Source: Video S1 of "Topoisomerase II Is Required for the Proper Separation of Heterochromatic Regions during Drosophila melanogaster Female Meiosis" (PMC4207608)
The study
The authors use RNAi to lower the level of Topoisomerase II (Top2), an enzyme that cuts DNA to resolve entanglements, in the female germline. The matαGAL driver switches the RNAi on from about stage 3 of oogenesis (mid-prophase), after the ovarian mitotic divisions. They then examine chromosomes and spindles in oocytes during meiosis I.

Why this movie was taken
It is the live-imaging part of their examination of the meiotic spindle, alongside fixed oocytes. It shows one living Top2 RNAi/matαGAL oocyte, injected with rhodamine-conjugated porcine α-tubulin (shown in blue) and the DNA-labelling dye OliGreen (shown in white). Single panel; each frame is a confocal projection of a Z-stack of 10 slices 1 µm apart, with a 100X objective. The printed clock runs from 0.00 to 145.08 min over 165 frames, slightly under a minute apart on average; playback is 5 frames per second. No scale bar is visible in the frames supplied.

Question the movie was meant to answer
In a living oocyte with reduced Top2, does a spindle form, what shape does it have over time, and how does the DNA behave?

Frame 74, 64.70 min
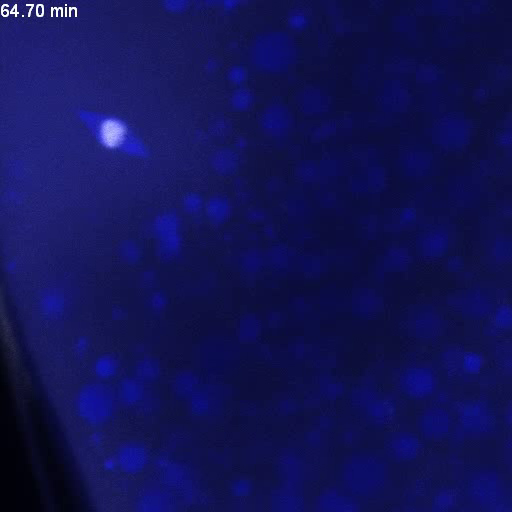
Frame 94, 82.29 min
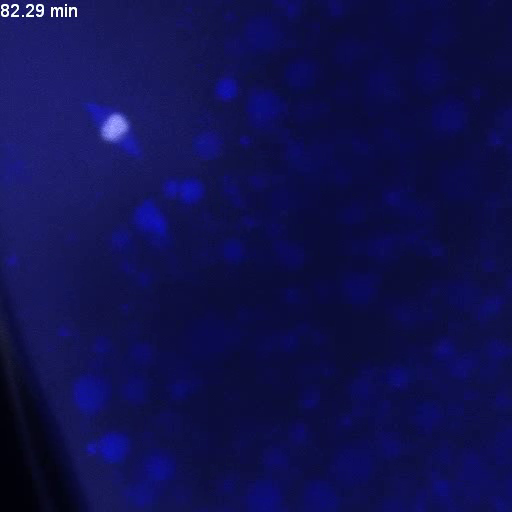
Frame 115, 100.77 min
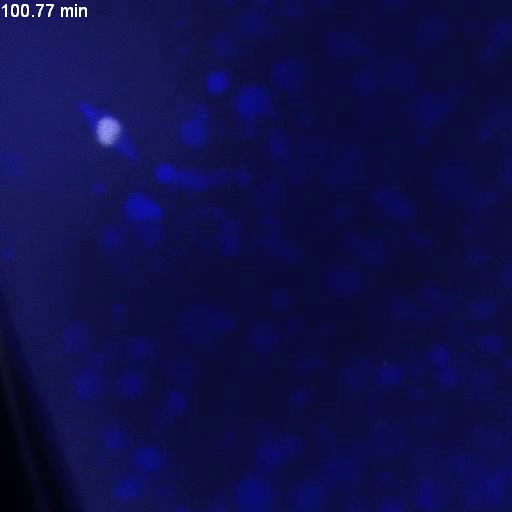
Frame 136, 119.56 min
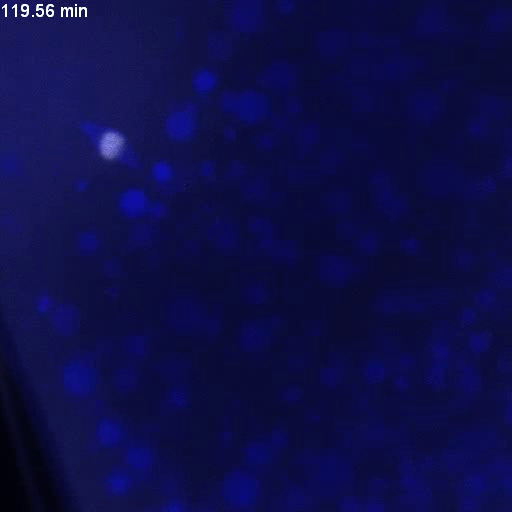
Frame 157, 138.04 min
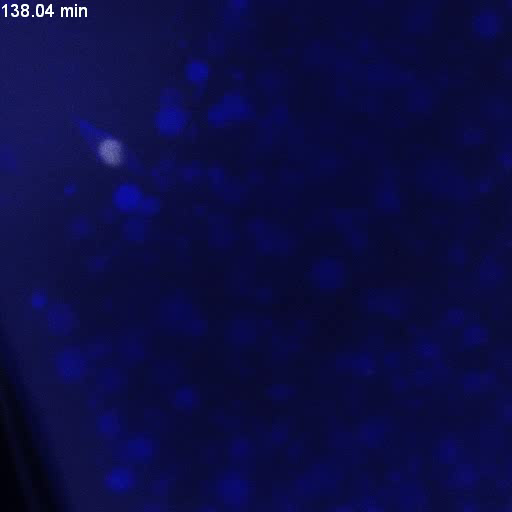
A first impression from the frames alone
The chromosome mass turns back and forth inside the spindle instead of staying locked to its axis. The frames show the slightly oval karyosome turning by about 30 to 40 degrees several times: toward lying across the spindle at about 67-77 min, back to oblique after about 95 min, and toward the spindle axis by about 128 min. The spindle turns by about 10 degrees or less over the same periods. Established knowledge: homologues attached to opposite poles should resist turning about an axis across the spindle. Inference: attachments may be few, unstable or not bioriented, or the mass may be rolling about the long axis and showing different faces of an irregular body. One compact mass of still-entangled chromosomes might turn as a unit more easily than separate bivalents.

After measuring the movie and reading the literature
Compact chromosome mass swivels more than its spindle
In one living fly egg cell with reduced Top2, the chromosomes stay in one compact lump that swivels by about 30 to 40 degrees three times, in both directions, while the spindle around it turns or leans only about a third as far.

Not tested, and not testable here: whether a control oocyte does the same, and what the kinetochores are doing. The counts are three swings in one oocyte.

In this Top2-depleted oocyte the chromosomes remain one compact, slightly pointed lump. The first reader said it turns back and forth inside the spindle, and measurement bears this out. Relative to the spindle, its long axis sits at about 62 degrees at 55-66 min, 90 (straight across) at 75-95 min, 68 at 98-118 min and 37 at 126-143 min, with frame noise of 3-4 degrees. The second swing takes about three minutes without refocus or brightness step.

The complete outline turns, not only an ellipse axis: +36, -30 and -33 degrees, correlation 0.96 in three of three swings against 0.15-0.35 unrotated. Letting the lump just follow the spindle leaves three times the mismatch. Rolling about the spindle's long axis imitates such a match in 2% of simulated bodies, oblique tumbling in 15%, in-plane turning in 94%.

Some measurements qualify this. The spindle axis moves about 12 degrees in the first swing, and the lower-right half leans about 8-11 degrees with the lump in all three swings while the other half barely does. That may be real coupling or blur. Interior texture gives the full angle in only one of three swings. The flip near 35 min is unusable because the lump looked round, and the last swing is less secure because half the spindle is faint. A scan also found an earlier turn near 48 min with a weaker match, which I leave out.

Homologues firmly held toward opposite poles should resist such turning, so attachments may be incomplete. That is inference. It may also be ordinary: stable bipolar attachment normally comes about two hours after breakdown, and wild-type kinetochores can cross the chromosome mass. On the other side, wild-type spindles and chromosomes are called stable for over an hour, and Top2-depleted oocytes keep X heterochromatin unseparated in 78 of 81 cases, with chromosomes 2 and 3 mostly unseparated as well.

The paper describes only assembly, lasting bipolarity and failure of achiasmate chromosomes to move out; no main figure shows turning. The nearest opened work follows kinetochores crossing the mass; what is left as new is the measured turn of the whole lump. The deciding test is the same outline analysis on control movies, then labelled kinetochores in 3D.

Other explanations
1. Normal prometaphase reorientation, no Top2 effect: about 0.4-0.5, untested. For: wild-type kinetochores with accumulated ROD cross the karyosome (PMC4608789 S5 legend); timing precedes normal biorientation. Against: wild-type spindle and chromosomes called stable for over an hour (PMC3154956), no mass angle measured.
2. Rolling about the spindle axis: about 0.06. Passes in 2% of simulations; mirror images fit badly (0.076-0.162). But length along the spindle changes little in swings 1 and 2, which does not speak against rolling; in swing 3 the extent along the spindle rises, which does.
3. Oblique tumbling: about 0.15; passes in 15% of simulations; still a turn relative to the spindle.
4. Internal shape change imitating a turn: about 0.12. Against: two- and three-lobed parts shift alike, area steady. For: texture turns only about 21 deg in 2 of 3 swings.
5. Optical artefact: under 0.05 for swings 1 and 2; about 0.15 for swing 3 (faint half-spindle, possible stack edge).
6. Spindle and mass swing together, so only part of the turn is relative: contributes about 10 deg of 30-40 on one side, not the whole.
7. Weakening spindle losing grip: about 0.25 as contributor. Arms shorten from about 55 to 42 px by 71 min and tubulin excess falls, but bleaching is not separable and swing 1 came with both halves well visible.

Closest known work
Nearest opened: PMC4608789 (passages). Same: chromosome reorientation inside a living Drosophila oocyte spindle; ROD-marked wild-type kinetochores migrate from one side of the karyosome to the other, dependent on CENP-E. Different: follows kinetochores, not the axis of the mass. Left as new: a measured turn of the whole compact mass relative to the spindle in 1 Top2 RNAi oocyte.
PMC2615114 (passages): achiasmate X chromosomes oscillate, autosome sets slip; most early masses show no discernible movement. Single chromosomes along the spindle, not mass turning.
PMC3154956 (passages): in gamma-tubulin mutants the whole spindle rotates about 60 deg and chromosomes rearrange; wild type called stable.
PMC6719438 (passages): timing of biorientation only.
PMC10807755, PMC3022845, PMC11809923 (passages): no mass turning within the spindle in what I read.
PMC4755749, PMC6063951 (not opened, abstracts): single bivalents rotate in human and mouse oocytes.
Papers outside the open library, and movies of these papers, were not checked.

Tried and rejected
Axis as noise of a round body: rejected after about 60 min, accepted for 28-36 min. Whole-oocyte rotation or mass simply following the spindle: rejected, though one half-spindle leans partly with it. Refocus or splice at swing 2: rejected. A fully steady spindle: my first wording, now dropped because of a check. A fourth swing at about 48 min: found by the scan, not counted because the lump was rounder and the match weaker. Rolling: unlikely; the length along the spindle does not decide it in swings 1 and 2. Late spindle-length profile on the lower right: discarded, yolk contaminates its background. Interior texture: weak, already 0.63-0.75 correlated unrotated.

